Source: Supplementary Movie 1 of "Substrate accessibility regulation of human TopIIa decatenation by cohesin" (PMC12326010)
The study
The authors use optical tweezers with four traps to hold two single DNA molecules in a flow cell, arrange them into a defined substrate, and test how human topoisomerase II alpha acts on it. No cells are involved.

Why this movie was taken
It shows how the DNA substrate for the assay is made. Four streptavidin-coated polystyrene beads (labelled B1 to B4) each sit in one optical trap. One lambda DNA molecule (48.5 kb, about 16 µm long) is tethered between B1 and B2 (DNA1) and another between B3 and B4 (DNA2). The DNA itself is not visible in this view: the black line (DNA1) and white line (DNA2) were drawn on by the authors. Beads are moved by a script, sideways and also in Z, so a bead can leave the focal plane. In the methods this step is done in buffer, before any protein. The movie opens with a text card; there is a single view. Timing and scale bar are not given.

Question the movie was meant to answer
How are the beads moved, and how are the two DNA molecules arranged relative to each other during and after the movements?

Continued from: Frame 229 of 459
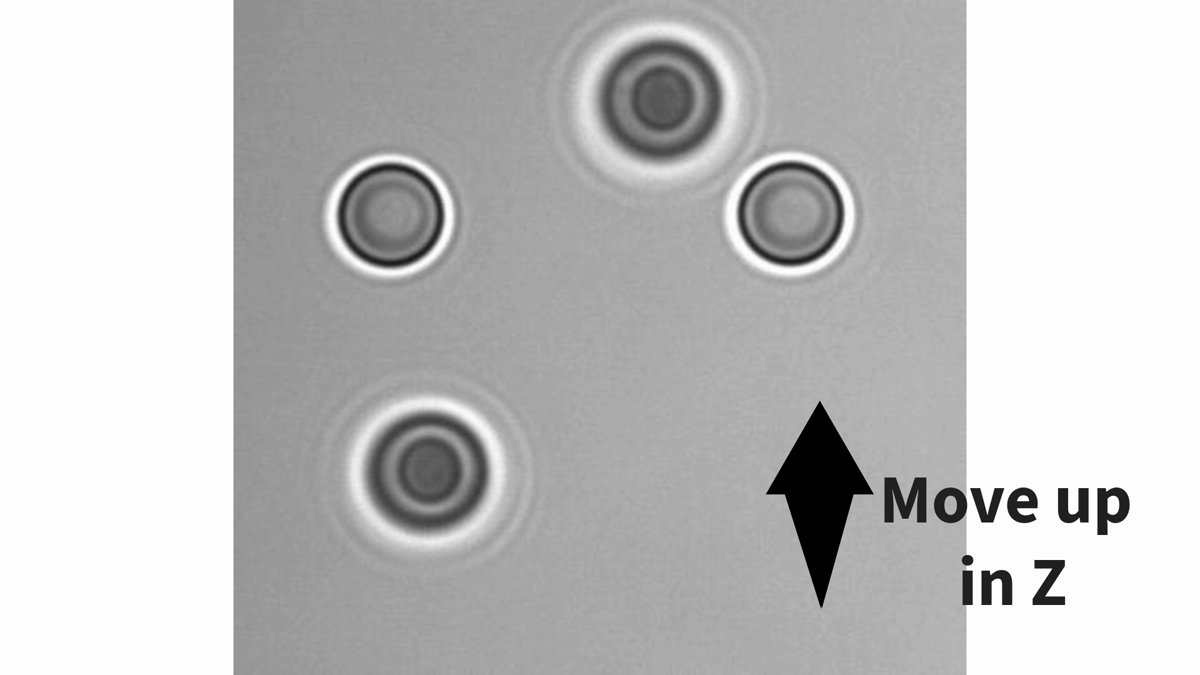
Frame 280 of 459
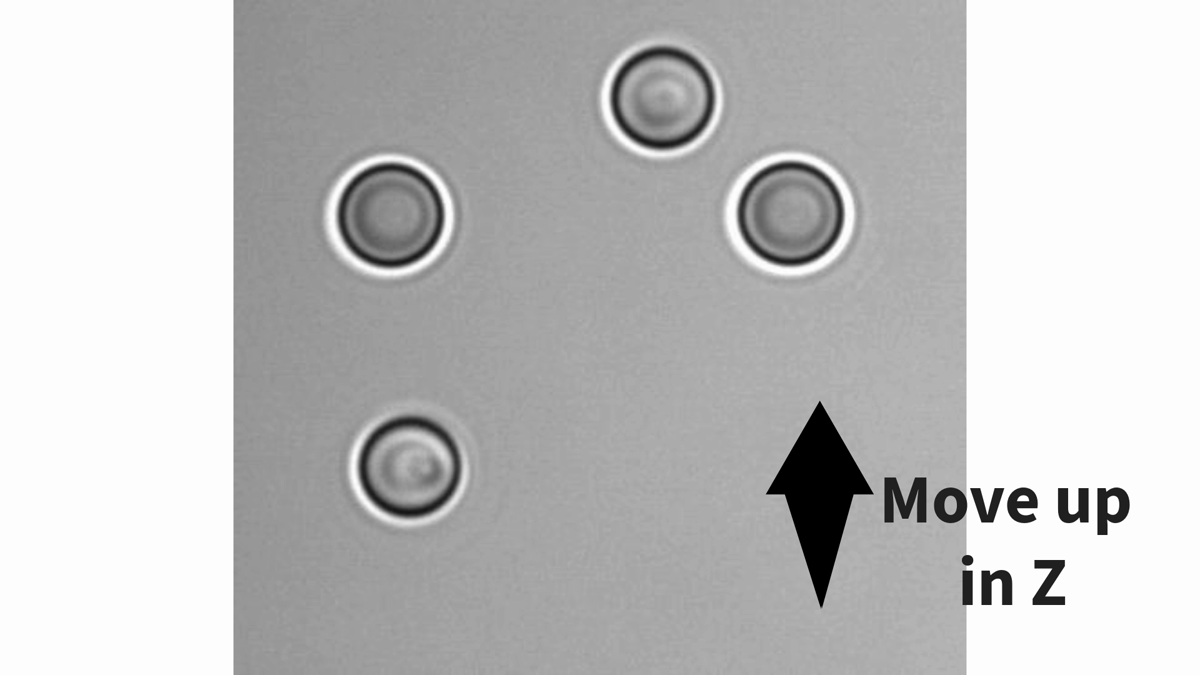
DNA2 is now hooked under DNA1: both its ends have been lifted above DNA1's plane while its middle must still pass below. B3 and B4 rose together, as expected. Their broad rings tightened quickly until they nearly matched those of B1 and B2, held there briefly, then changed to smaller rings with brighter centres. That appearance differs from the lowered state, so the beads have gone through DNA1's plane to its other side rather than merely returning to it.

Because intact duplexes cannot pass through each other, DNA2 should now dip beneath DNA1 and probably press up on it. DNA2 is still taut: at the pause B4 had regained its starting ring pattern, yet it sat about 4% of a bead diameter nearer to B3 than it had then. B4's larger drift away from B3 during the lift reverses its slide on the way down, so that part is probably the tilted trap axis. B1 and B2 have not visibly moved, so DNA1's ends feel little sideways pull, but a lift of DNA1's middle would not show. The wrap is still incomplete: B3 remains on the far side and must come back over DNA1.

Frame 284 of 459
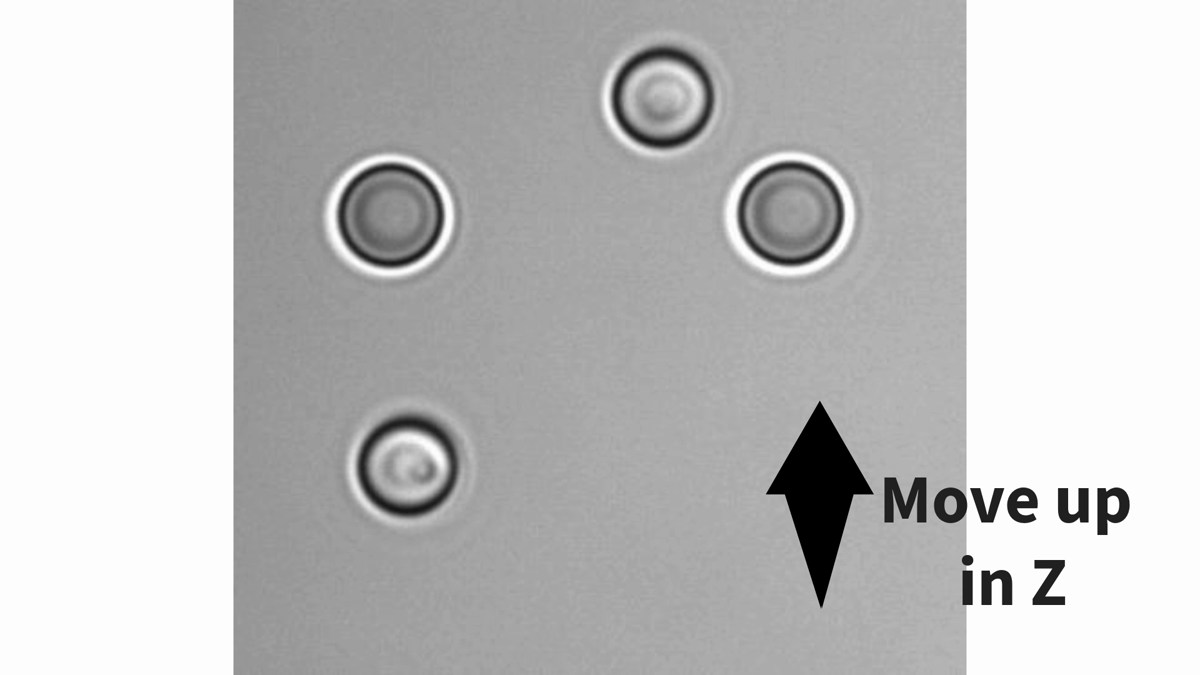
DNA2's ends are still being raised, which should deepen its hook beneath DNA1. The lift was therefore not finished at the last note. B3 and B4 continue to change together, with brighter centres, thicker dark rings and fading outer halos, in the same direction as before. B1 and B2 look the same throughout, so only DNA2's beads are changing height.

Since the underpass cannot escape through intact DNA1, each further step upward should make the already taut DNA2 take a slightly longer and steeper path, and probably press the two duplexes together more firmly at the crossing. Nothing in so short an interval measures that load. B1 and B2 hold their positions, but stiff traps can resist several piconewtons with a displacement too small to see, and B4's slow drift outward still follows the tilt of its trap. The added height presumably gives B3 room to pass over DNA1. B3 has not started back, so the duplexes are hooked but the wrap is not closed.

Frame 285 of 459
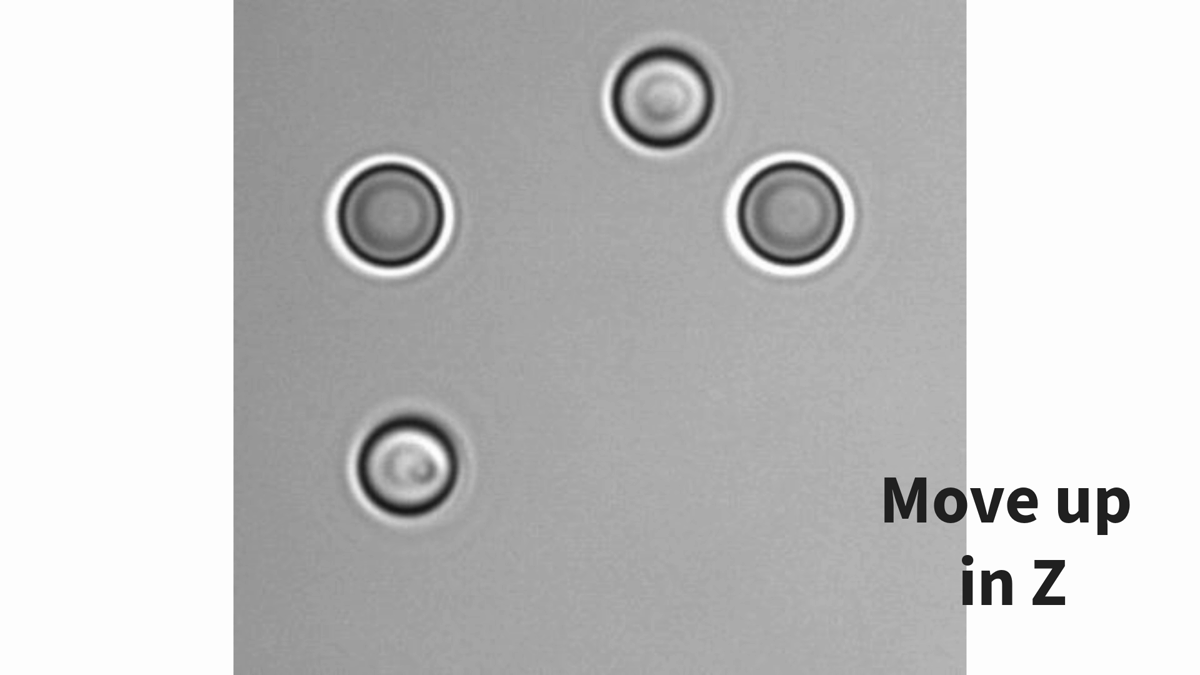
The duplexes have not changed: DNA2 is still hooked under DNA1, with both its ends held above DNA1's plane. The beads look exactly as they did one frame before, because the camera image is renewed only every second frame here and only the arrow beside "Move up in Z" has been removed. This step therefore says nothing about whether the lift is ending.

B3 is still on the far side of DNA1, so the wrap remains open and could still be undone by reversing the moves.

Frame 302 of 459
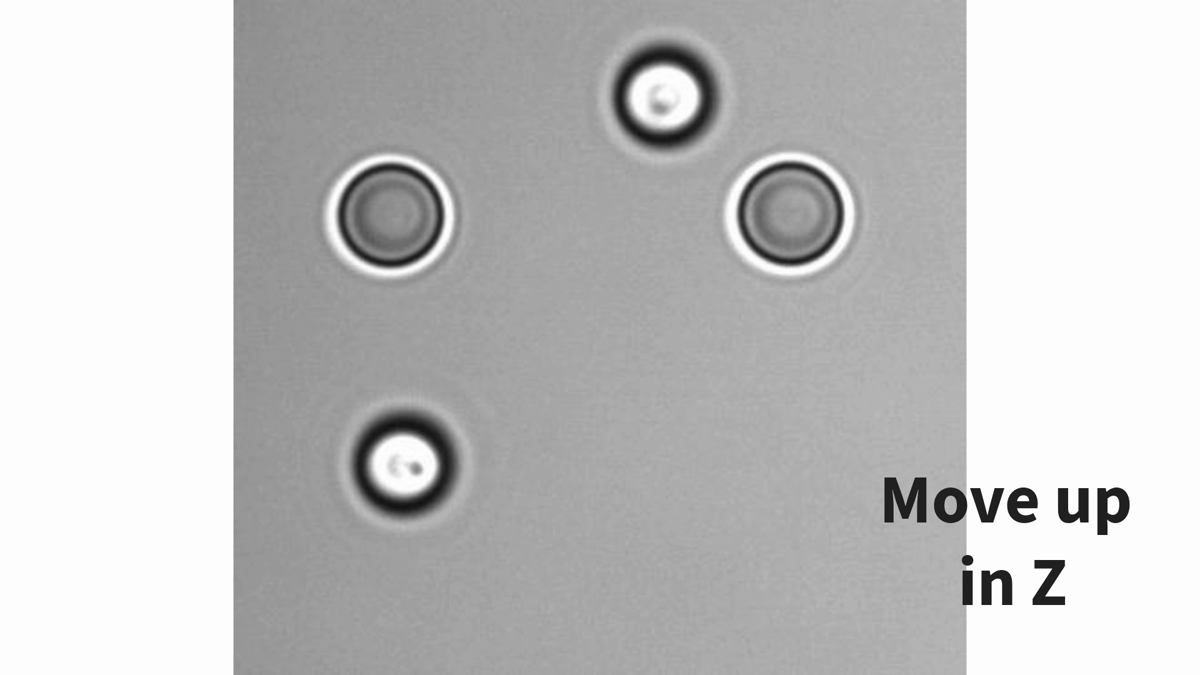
DNA2's ends have been lifted further above DNA1 and are now held there, leaving DNA2 hooked more deeply beneath DNA1. B3 and B4 kept developing brighter centres and thicker dark rings, quickly at first, then levelled off and stayed steady over the latter part of the interval. B1 and B2 look unchanged, so DNA1's ends remain at their original height and spacing.

The rise probably gives B3, which is much wider than a duplex, room to be carried back over DNA1 without striking it. DNA2 was already taut and must now take a slightly longer path down under DNA1 and up again, so its tension has probably increased, or DNA1's middle has been lifted a little to share the demand. B4 kept sliding outward until the rise stopped and then stood still. That follows the tilt of its trap and so neither shows nor excludes a change in DNA2's pull. B3 has not started back, so the wrap is still open.

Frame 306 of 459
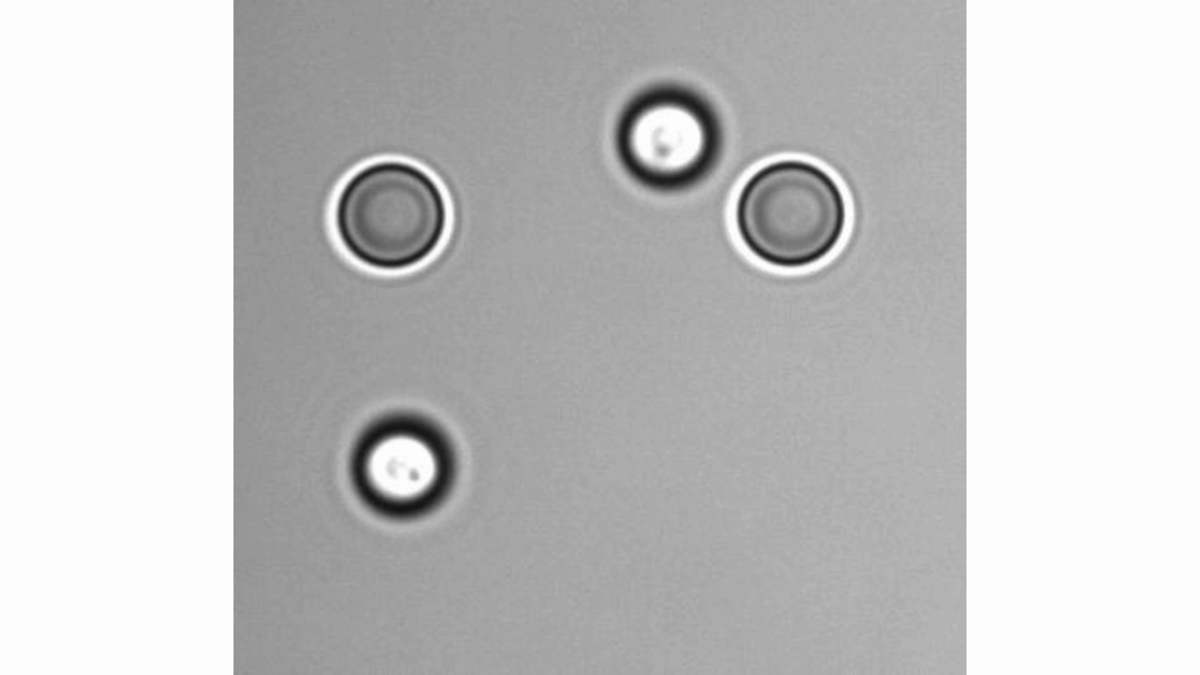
B3 has started back toward DNA1 while raised, the move that should close DNA2's hook into a wrap, and the tension in DNA2 drops at once. B3 stays still at first, then shifts about a third of the way to the B1–B2 line along nearly the path it came by, about the size of its earlier steps. B1 and B2 keep DNA1 where it was.

B4, the near-side anchor, springs back away from B3 by about 3% of a bead diameter in the same moment, with no change in the height command shown. This recoil supports the reading that the taut DNA2 had been pulling it. The centres of B3 and B4 also brighten slightly, which fits both beads rising a little in their traps as DNA2's downward pull around DNA1 eases.

The B3–B4 gap has shortened by roughly 6%, enough to give DNA2 back some slack. Because B3 returns above rather than below, it is not simply retracing the underpass. It is still on the far side, so the wrap remains open.

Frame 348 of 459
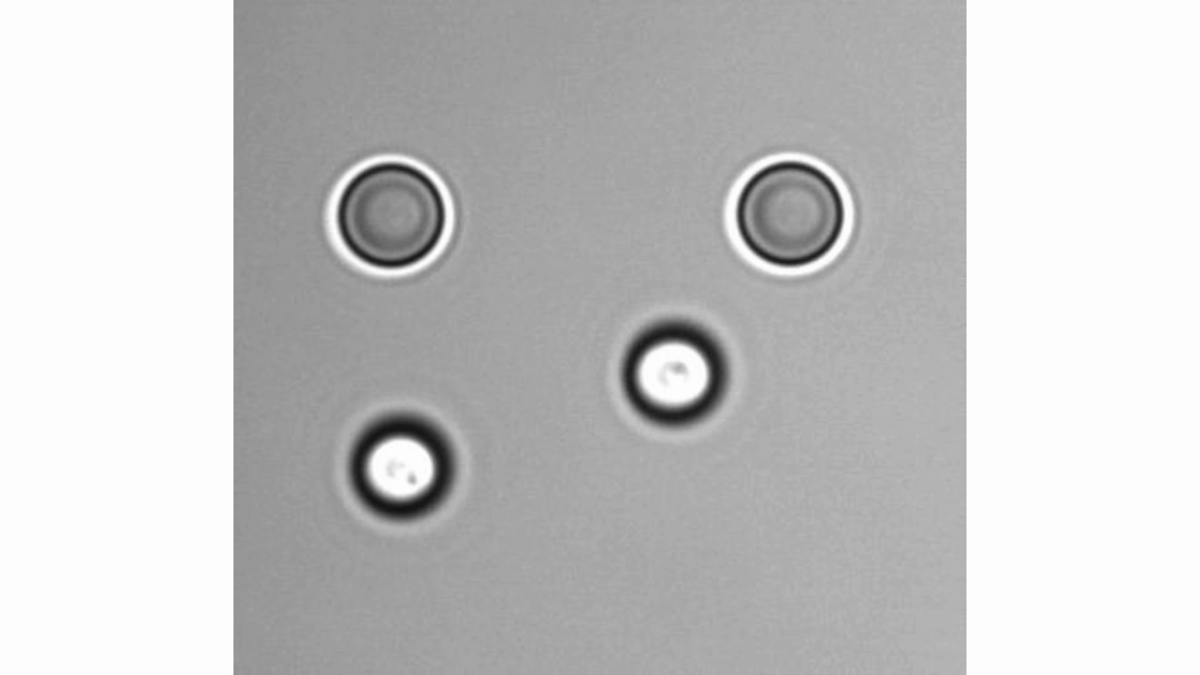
DNA2 is now wrapped once around DNA1, making the first full turn of the braid. B3 passed above the B1–B2 line in regular steps and is now stepping away on the near side, keeping its bright centre and dark ring. Having gone out below and come back above, DNA2 should run from B4 under DNA1, around its far side and back over it to B3. With intact duplexes and tethers, pulling the ends cannot remove this turn.

The passage was not clean. As B3 moved just past the line, B1 and B2 were drawn together and toward the near side, narrowing their gap by almost 1%. On B3's next full step they sprang back, and B3 turned over, the marks inside it changing at once. DNA1 was probably caught and pushed by B3, or by DNA2 at its attachment there, then slipped free beneath the bead. B4 stayed still, so DNA2's other arm carried little of that pull.

B4 finished its recoil early in B3's return, so DNA2 was slack while B3 crossed. The slack is now used up: DNA2's detour around a straight DNA1 would be about a sixth longer than its path at the last note, and B1 and B2 have begun to move slightly inward again. DNA1 is therefore probably being bowed toward the near side.

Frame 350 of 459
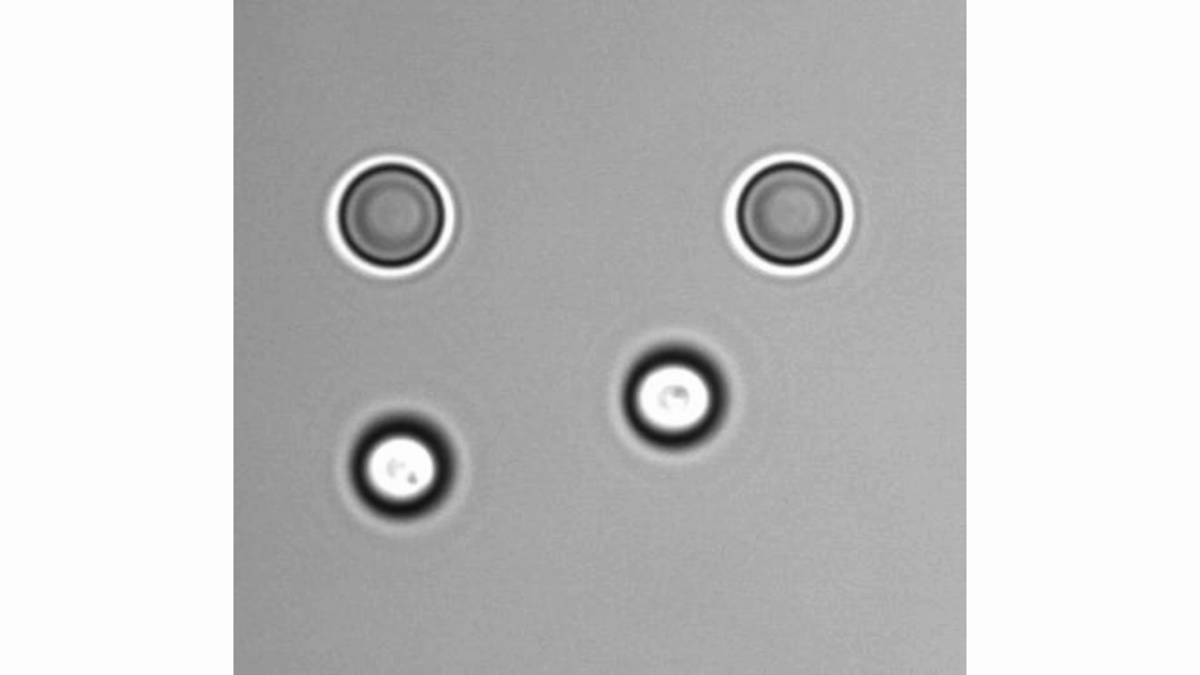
The braid keeps its single turn, and B3's continuing retreat is pulling that turn tighter around DNA1. B3 completes another quick step straight away from DNA1 on the near side. It is still short of B4's level. Its bright centre and thick dark ring are unchanged, so it travels at the same raised height.

The B3–B4 gap shrinks by about 2%, yet DNA2's path around DNA1 would grow by roughly 4% if DNA1 stayed straight. The two molecules probably share this demand: DNA2 extends further while DNA1 bows a little more toward the near side, raising tension in both. B1 and B2 move inward by a further small amount, only about half a percent of a bead diameter in total but in the direction such a pull requires. B4 hardly moves. No further crossing has been made.

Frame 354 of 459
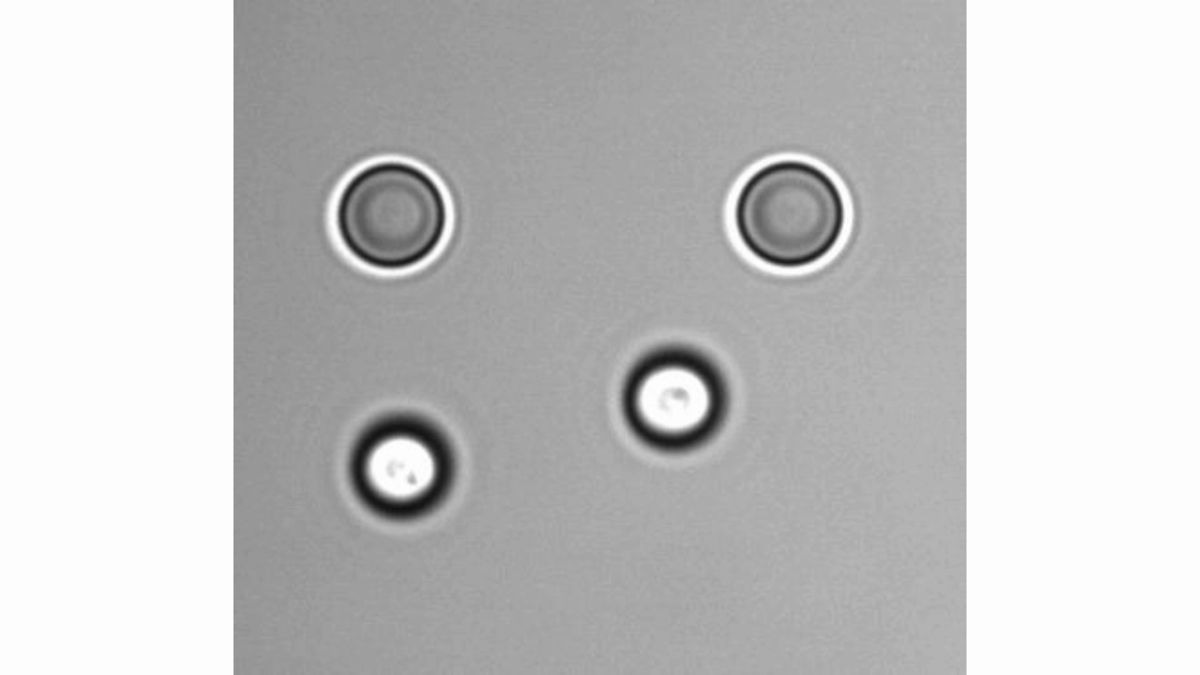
The single-turn braid is now being held almost unchanged, with DNA2 still wrapped once around DNA1. B3 makes at most a barely measurable further shift away from DNA1, so its retreat, which the last note called continuing, has essentially paused short of B4's level. B3 and B4 keep their bright centres and thick dark rings, so both ends of DNA2 remain above DNA1's plane, and B1 and B2 still hold DNA1's ends in place.

With the four ends nearly fixed, neither molecule is being asked for appreciably more length, so tension and the bowing of DNA1 probably stay about constant. The contact between the duplexes may still slide or fluctuate, but that cannot be seen here. Holding still does not release the turn, since this would require a broken tether, a cut duplex or B3 going back around DNA1. The pause may be another gap between scripted steps.

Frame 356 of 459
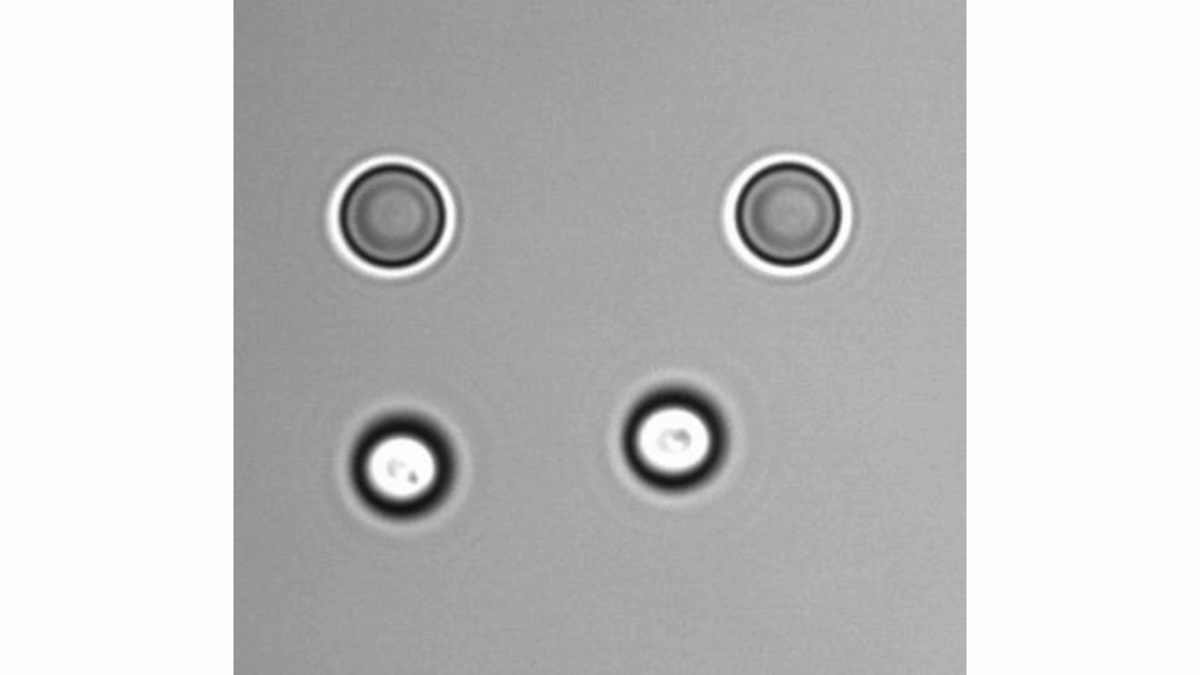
The braid keeps its single turn, and B3 is clearly pulling that turn tighter. After the hold, B3 takes another large step straight away from DNA1, so the pause was indeed a gap between steps. It still stops short of B4's level. Its bright centre and dark ring are unchanged, so it moves at constant height above DNA1.

If DNA1 stayed straight, this step would lengthen DNA2's path around it by about 7%, even though the B3–B4 gap shrinks slightly. DNA2 probably extends further while DNA1 is drawn into a deeper V toward the near side. In the same moment B1 and B2 are pulled toward each other and toward the near side, leaving their gap about 1% shorter than at the start, and B4 shifts slightly toward DNA1. The shifts are small, but B1 is far from B3, so overlapping images cannot explain them, and every bead moves in the direction a tightened hook requires. Had DNA1 slipped off during B3's passage, DNA2 would now be slack at this gap and B1 and B2 would stay still. The pull is therefore good evidence that the two DNAs are linked and their tethers intact. No new crossing is made.

